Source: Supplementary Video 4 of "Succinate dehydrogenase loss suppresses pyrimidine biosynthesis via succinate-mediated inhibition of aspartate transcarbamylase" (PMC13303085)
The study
The authors use a genetically encoded aspartate sensor and live-cell imaging to follow relative aspartate levels and cell proliferation together in cultured cancer cells, under several ways of limiting aspartate.

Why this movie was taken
It shows the limitation model that uses no drug. The cells are clonal human 143B osteosarcoma cells lacking both GOT1 and GOT2, so they cannot make their own aspartate and depend on aspartate in the medium. They were kept in 20 mM aspartate, then washed with saline and switched at time zero to 6 mM aspartate in DMEM without pyruvate. Green is jAspSnFR3, a cytosolic sensor that is brighter when aspartate is higher; red is a nuclear-localised red protein (NucRFP, an mRuby2 variant), used to count nuclei and to normalise the green signal. Single panel, Incucyte imaging about every 3 h; the printed clock runs from 0 to 3 d 1 h 4 min. Scale bar 200 µm; field 0.88 x 0.65 mm.

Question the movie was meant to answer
How do the aspartate signal and the number of cells behave over time after the switch to lower aspartate?

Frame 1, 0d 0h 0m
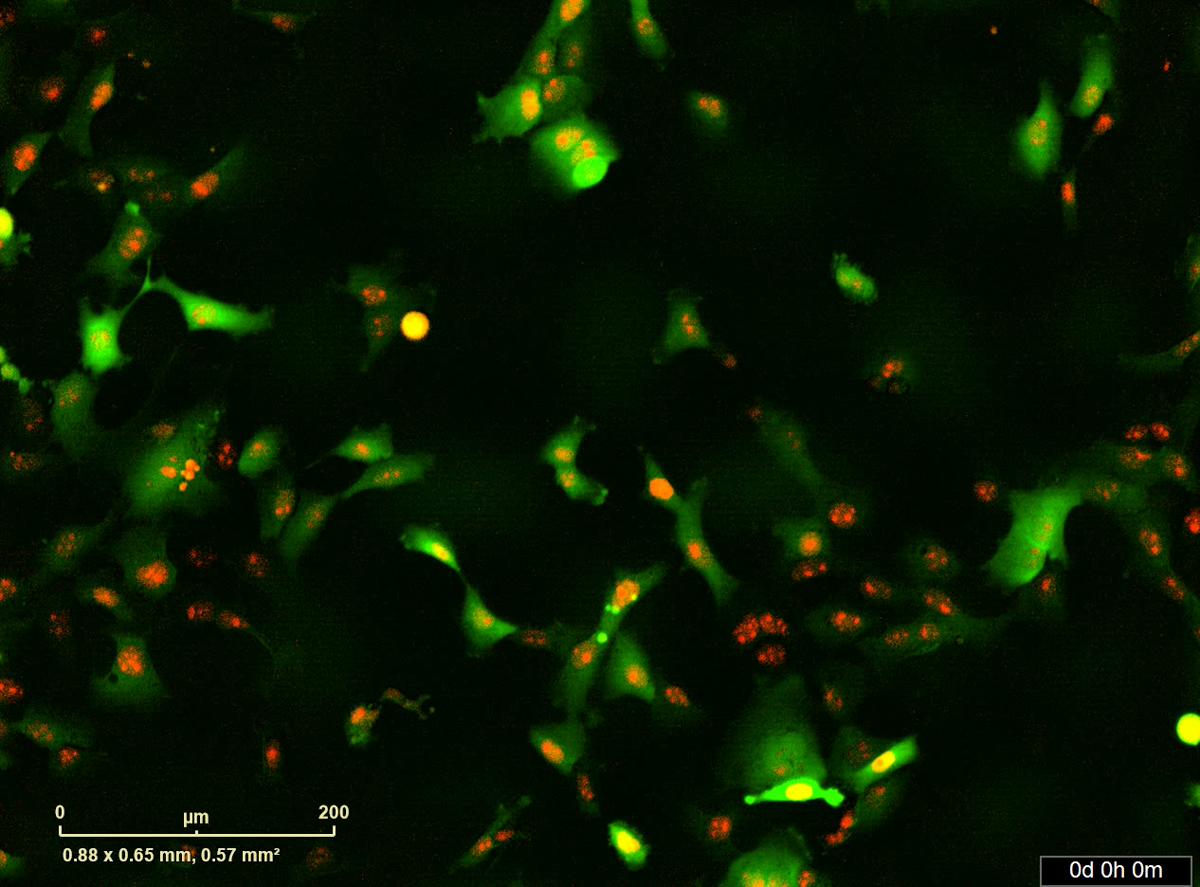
These are 143B osteosarcoma cells that cannot make their own aspartate. GOT1 (cytosol) and GOT2 (mitochondria) normally make it by moving glutamate's amino group onto oxaloacetate, and proliferating cells spend it on protein, asparagine, purines and pyrimidines. With both enzymes gone, the cytosolic pool depends on uptake, which is inefficient in many cancer cells, probably why millimolar aspartate is needed. Losing the GOTs also breaks the malate-aspartate shuttle, so without pyruvate the cells have fewer ways to reoxidise cytosolic NADH. The drop from 20 to 6 mM asks whether slower entry lowers the pool, and whether division slows with it.

At time zero the cells should still carry aspartate loaded at 20 mM. Most are attached and spread, singly or in loose groups with ample free space, so crowding should not limit growth yet. jAspSnFR3 fills many cell bodies but varies widely between neighbours. The clone may still express the sensor unevenly, and cell thickness also matters, so change over time says more than one cell's brightness. NucRFP marks the nuclei, often with brighter spots that are probably nucleoli. One large cell holds several nuclear pieces, suggesting an earlier faulty division. A few compact, round cells bright in both reporters could be mitotic or dying; one frame cannot tell.

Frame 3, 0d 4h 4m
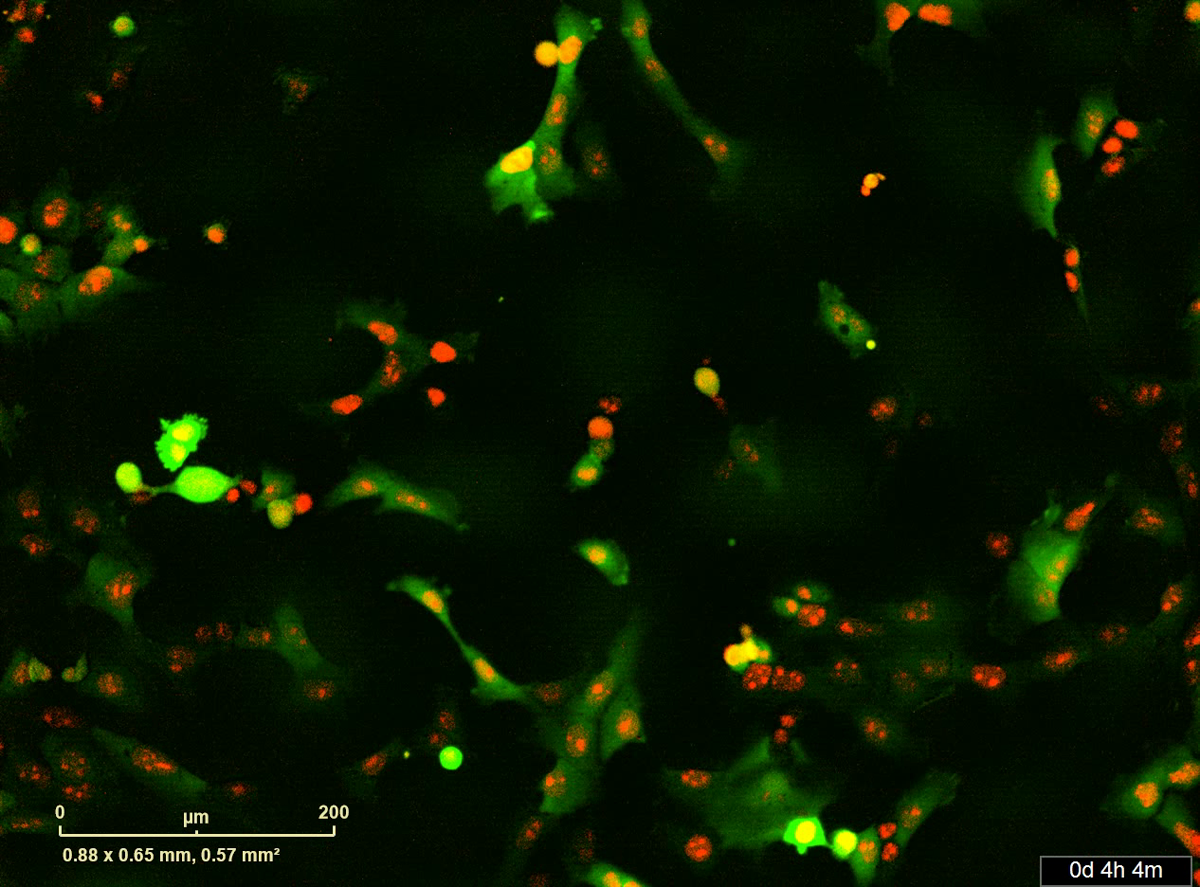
The cells are still dividing, probably on aspartate carried over from 20 mM plus what 6 mM supplies. The compact, round cell beside the loose pair at time zero is replaced by 2 h 14 min by two compact NucRFP nuclei flanking that pair, most likely its daughters, so that cell was probably mitotic rather than dying. Other close nuclear pairs, such as one in a slender cell, suggest further divisions, perhaps by cells already committed to mitosis.

jAspSnFR3 is modestly dimmer in many spread cells, including the linked central pair and the large flat cells, while their NucRFP shows no matching fall. That fits a pool starting to drain as consumption outpaces uptake, though spreading could contribute and four hours is short. The brightest cells have contracted, so thickness probably concentrates their signal.

A few cells are also probably dying: bright, clustered fragments have appeared, but death at this low level could reflect the wash or background turnover.

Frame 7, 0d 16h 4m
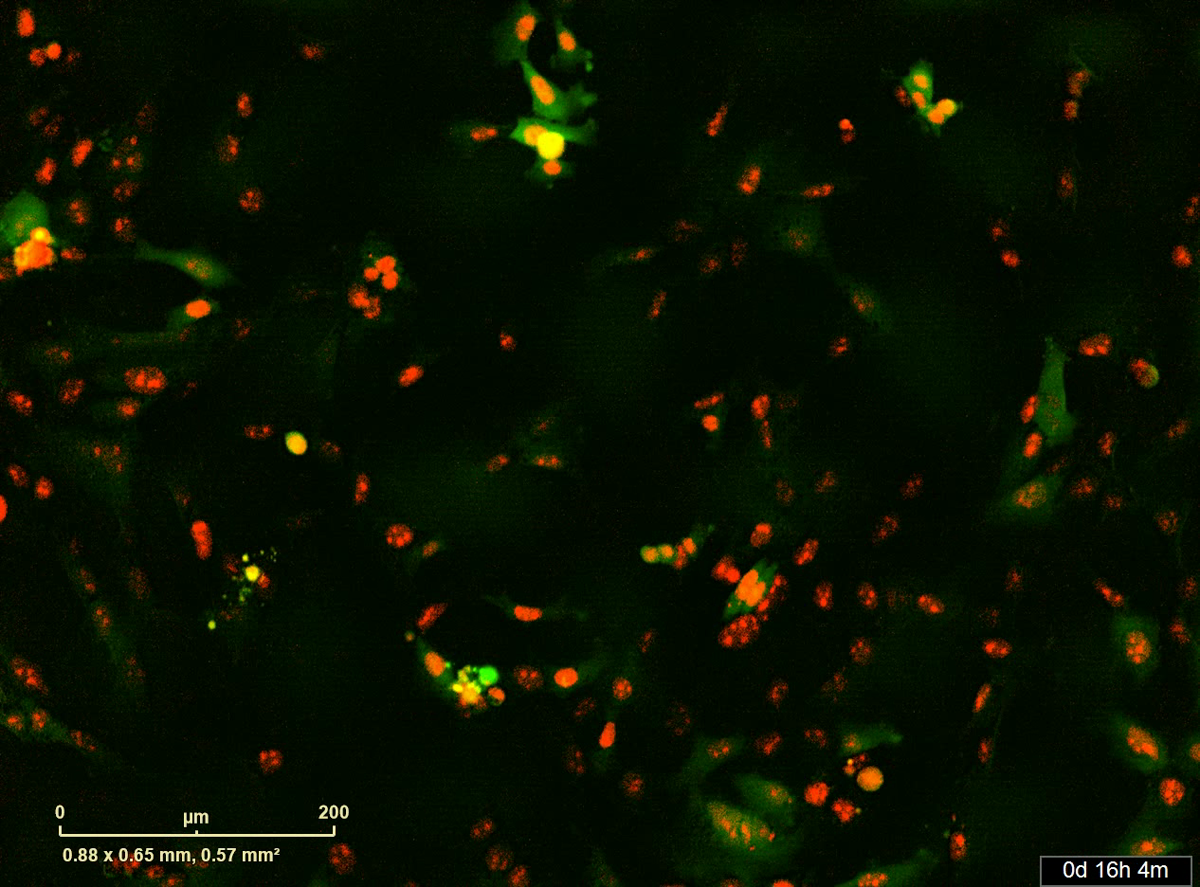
The cells' aspartate pools are draining while the population still grows. jAspSnFR3 fades stepwise from 4 to about 13 h until most cytoplasm is barely visible, whereas NucRFP stays clear. That argues against general reporter loss or dilution and fits uptake from 6 mM falling short of consumption, though cells spreading thinner could add to it. The strongly contracted cells of 4 h are no longer there at 7 h; one, with two nuclei, has probably re-spread as a large, dim binucleate cell nearby, supporting thickness as the source of its brightness.

Nuclei look more numerous, allowing for migration across the field, so division has not stopped. A shrinking pool need not mean no supply: imported aspartate may go straight into nucleotides and protein, and growth adds demand and dilutes what remains.

Scattered cells also die. One blebs into lobes by 10 h and breaks into fragments by 13 h, an apoptosis-like sequence. Bright signal in such condensed remains should not be read as high aspartate.

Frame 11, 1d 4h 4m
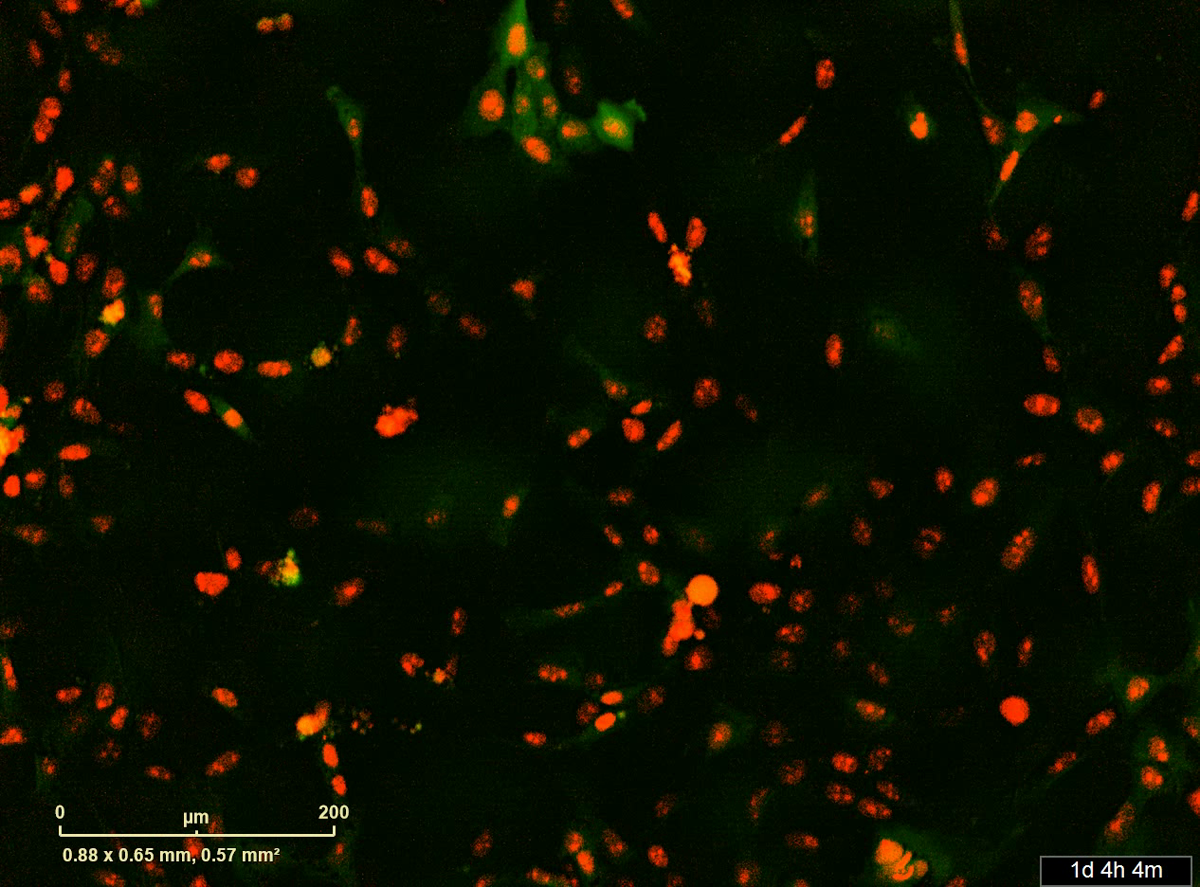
The cells now work from a low aspartate pool, yet this is when their number climbs fastest. From 16 to 25 h jAspSnFR3 fades further in most cells, including the large flat ones, then changes little by 28 h. Uptake may now roughly match use, or the signal may be too near background to show further decline. Meanwhile NucRFP holds or brightens slightly, strengthening the case against general reporter loss. The countable nuclei rise from about 170 to 250, roughly half as many again in 12 h, and two round cells filled with NucRFP are probably mitotic, their nuclear envelopes open. Low free aspartate has therefore not yet visibly slowed division, although migration into the field could add to the gain.

One clustered group stays brightest but also dims; its members may be relatives sharing higher sensor expression or better aspartate retention. The compact bright cell of 16 h re-spreads as a dimmer spindle by 25 h, so it was alive and probably bright through thickness. Another cell rounds by 22 h and becomes lobed by 28 h, probably dying, possibly after failed mitosis.

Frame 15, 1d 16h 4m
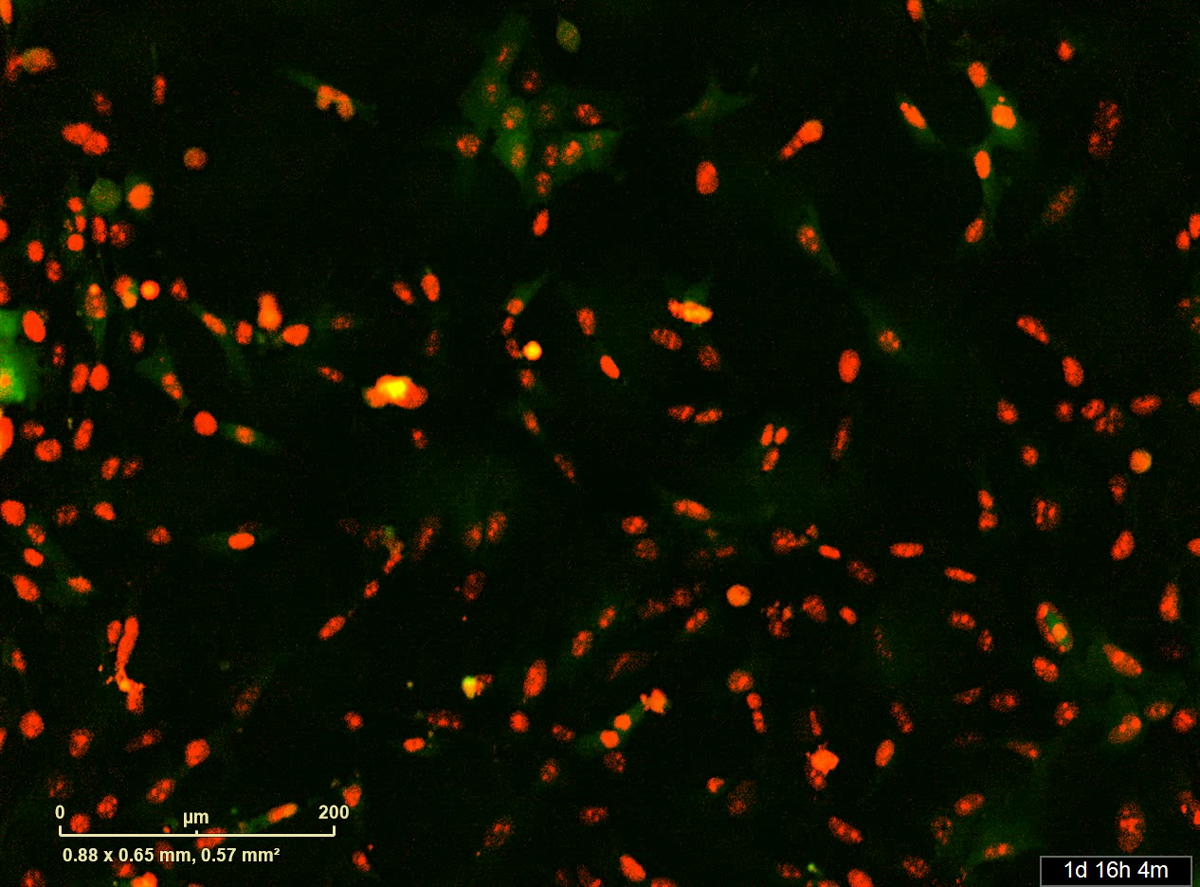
The cells keep dividing on a low aspartate pool, so 6 mM outside still seems to supply enough for some growth. Most cytoplasm was already faint at 28 h and changes little. The loose cluster that had stayed brightest shows the clearest further decline: two compact, bright cells at its edge at 31 h are probably a division, and by 40 h the group has spread, holds more nuclei and is dimmer. Growth and division probably consume and dilute its aspartate, while thinning also lowers the signal. Elsewhere, closely apposed nuclei suggest recent daughters, but the overall gain in NucRFP nuclei looks modest, so proliferation may be slowing.

A brightly jAspSnFR3-positive cell appears at the field's edge by 37 h, most likely having migrated in, so it need not represent recovery.

Losses continue. One lobed cell stays compact for 12 h while both reporters intensify, more likely condensation of a dying cell than rising aspartate; others leave fragments.

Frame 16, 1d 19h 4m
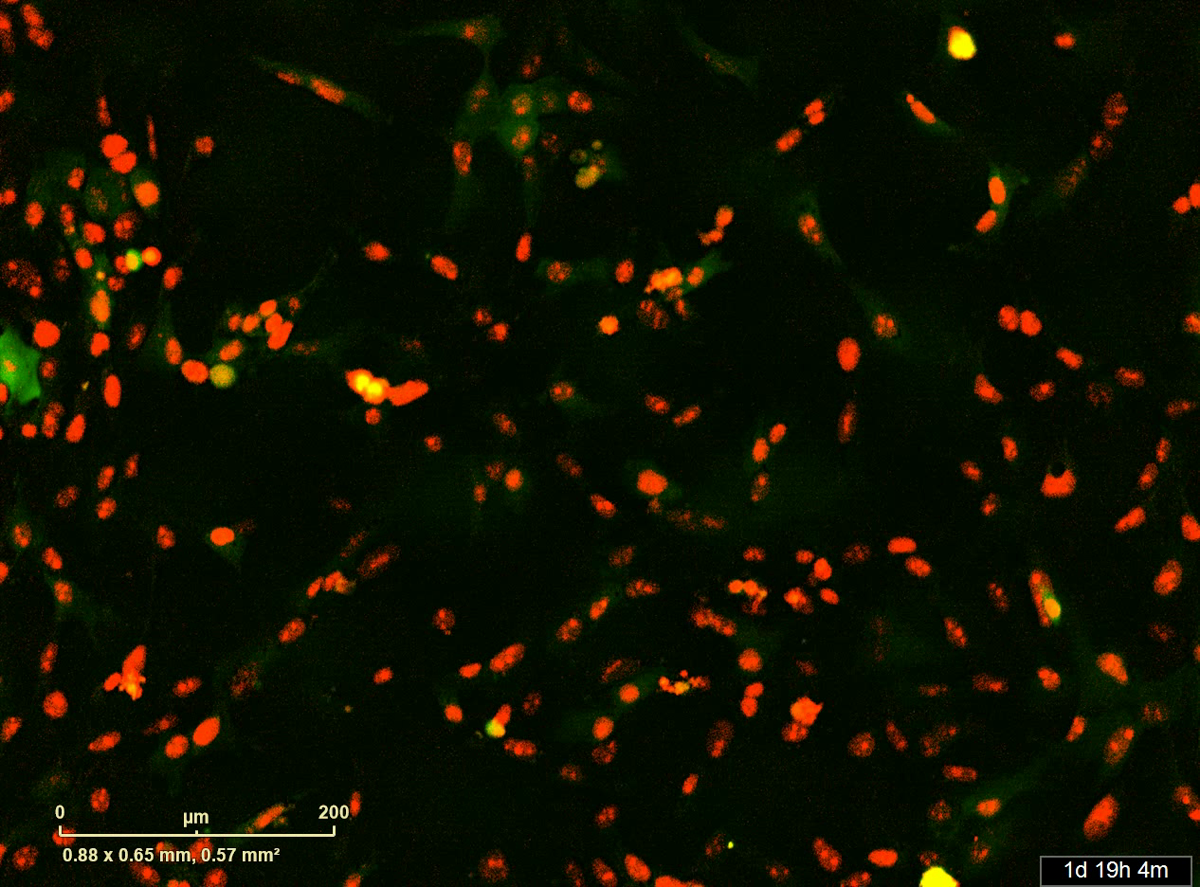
The cells go on dividing and dying with little change in their already low aspartate pools. The rounded cell among the crowded nuclei at upper left, both reporters spread through it at 40 h, has been replaced by dim, flat cytoplasm with one larger NucRFP patch and a few faint specks. That fits mitotic exit, but no pair of daughters is evident, so it may have left mitosis without dividing. Not far away, a spindle-shaped cell has probably rounded up for division, its NucRFP now diffuse and its jAspSnFR3 brighter. Rounding alone can explain that gain, so it is not evidence of refilling.

The recent arrival at the left edge stays bright though well spread, so thickness is a poor explanation; it more likely expresses more sensor or holds more aspartate. The brighter central cluster loosens as its cells extend and disperse.

Deaths continue: pale lobes appear beside that cluster, and a contracted cell lower in the field is replaced by a string of fragments. Two newly intense, compact bodies are probably condensed or detached cells. With turnover and migration, net growth over three hours is unclear.

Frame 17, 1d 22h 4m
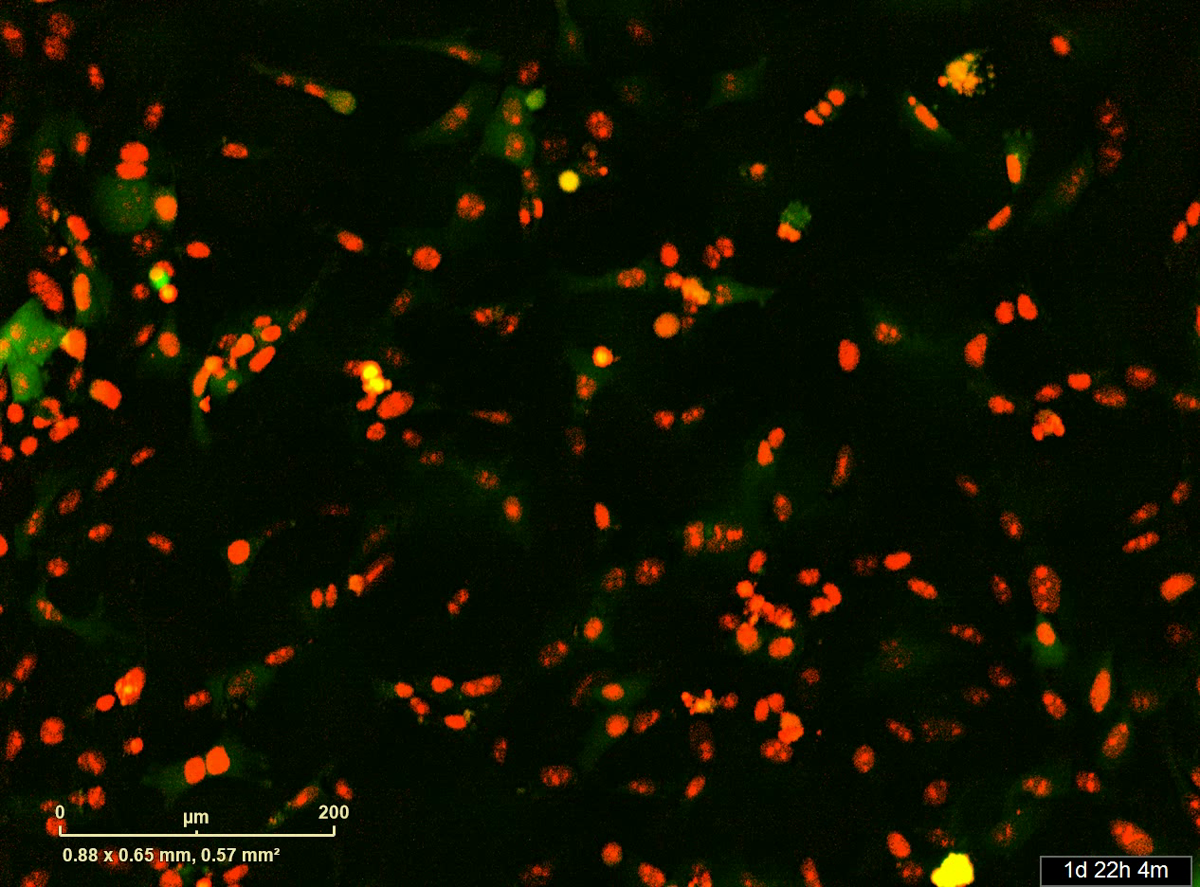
The cells' aspartate pools stay low while turnover continues. At upper left, where a cell had left mitosis three hours earlier, one large, domed cell now lies with several small, scattered NucRFP pieces instead of two daughters. It probably slipped out of mitosis undivided, leaving a multinucleate cell; its stronger jAspSnFR3 accompanies renewed rounding, so thickness may explain the gain.

One of the two intense, compact bodies of 43 h has become a speckled, blebbing cluster ringed by small beads, which favours an apoptosis-like death although blebbing can reverse; the other, at the lower edge, stays condensed. A spindle cell in the upper field has probably contracted and blebbed into jAspSnFR3-positive lobes, so fairly elongated cells may also be lost.

Compactness does not always mean death. The small bright cell pressed against a large nucleus at the right has spread beside it, with a distinct nucleus and dimmer cytoplasm, so thickness probably caused its earlier brightness. A new round cell filled with NucRFP near the centre is probably mitotic. The round cell expected to divide on the left is gone, but crowding prevents identifying its daughters.

At the left edge, the bright jAspSnFR3 region now includes a second cell body, either a sister or another arrival. Most other cytoplasm stays faint. Net growth over these three hours is unclear.

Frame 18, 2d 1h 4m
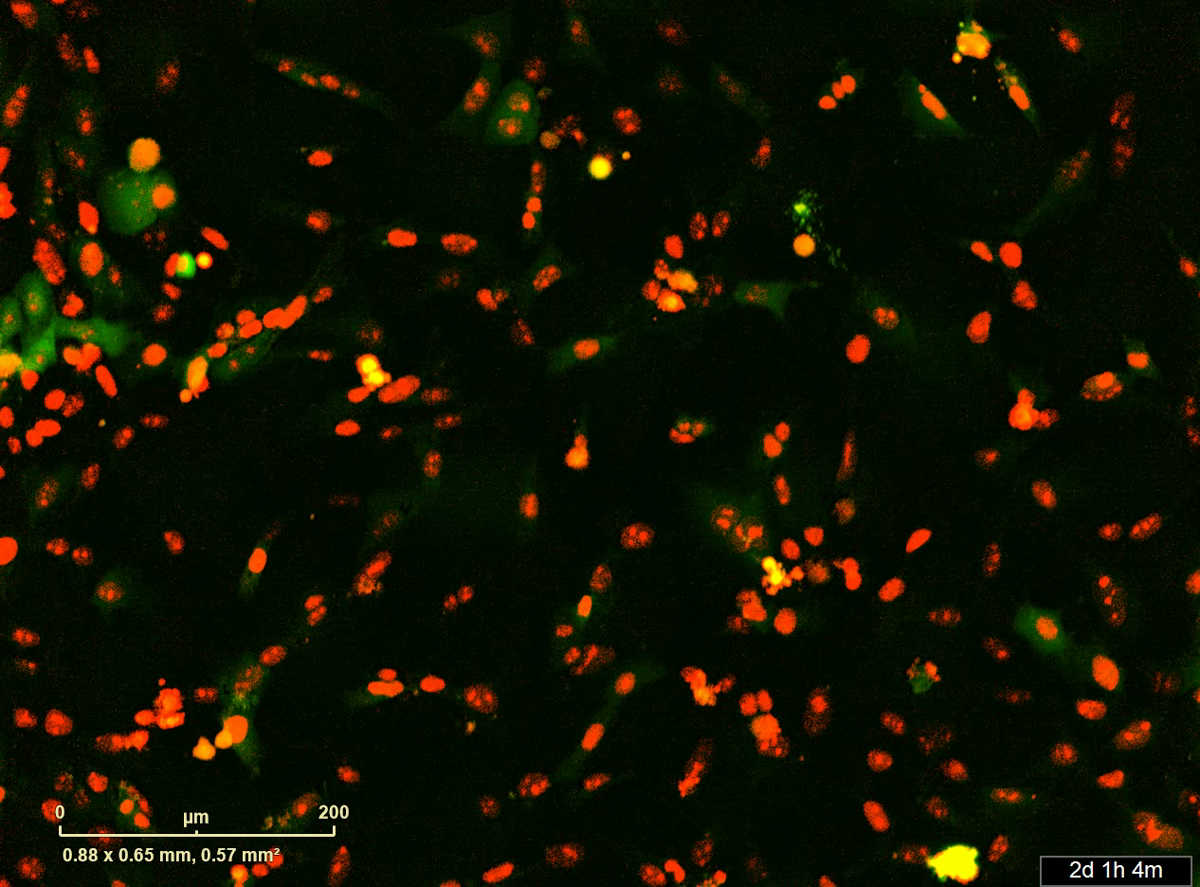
The cells continue turning over on low aspartate pools, with death the clearest change in this interval. In the upper field, the contracted cell with jAspSnFR3-positive lobes has given way to scattered granules and a round body, strengthening the case that it was dying. Elsewhere a compact, jAspSnFR3-containing cell has become lobed and a bright condensed body has appeared among the crowded central nuclei, both probably dying. In the lower left, compact bodies bright in both reporters lie where a cell with paired nuclei had been; they could be dying or rounded cells.

The speckled cluster at upper right is compact again, with only a few beads around it, so it may be a blebbing cell or loosely attached remains.

The large multinucleate cell at upper left brightens further in jAspSnFR3 while staying domed. A smooth, round body bright in both reporters now touches it where two close nuclei had been; it could be mitotic or dying.

The bright left-edge group now spreads over several nucleated cell bodies, while the small cell at right has flattened yet stays moderately bright, so sensor or aspartate levels still differ between cells. Most cytoplasm remains faint, with no general recovery. Close nuclear pairs persist, but net growth is unclear.

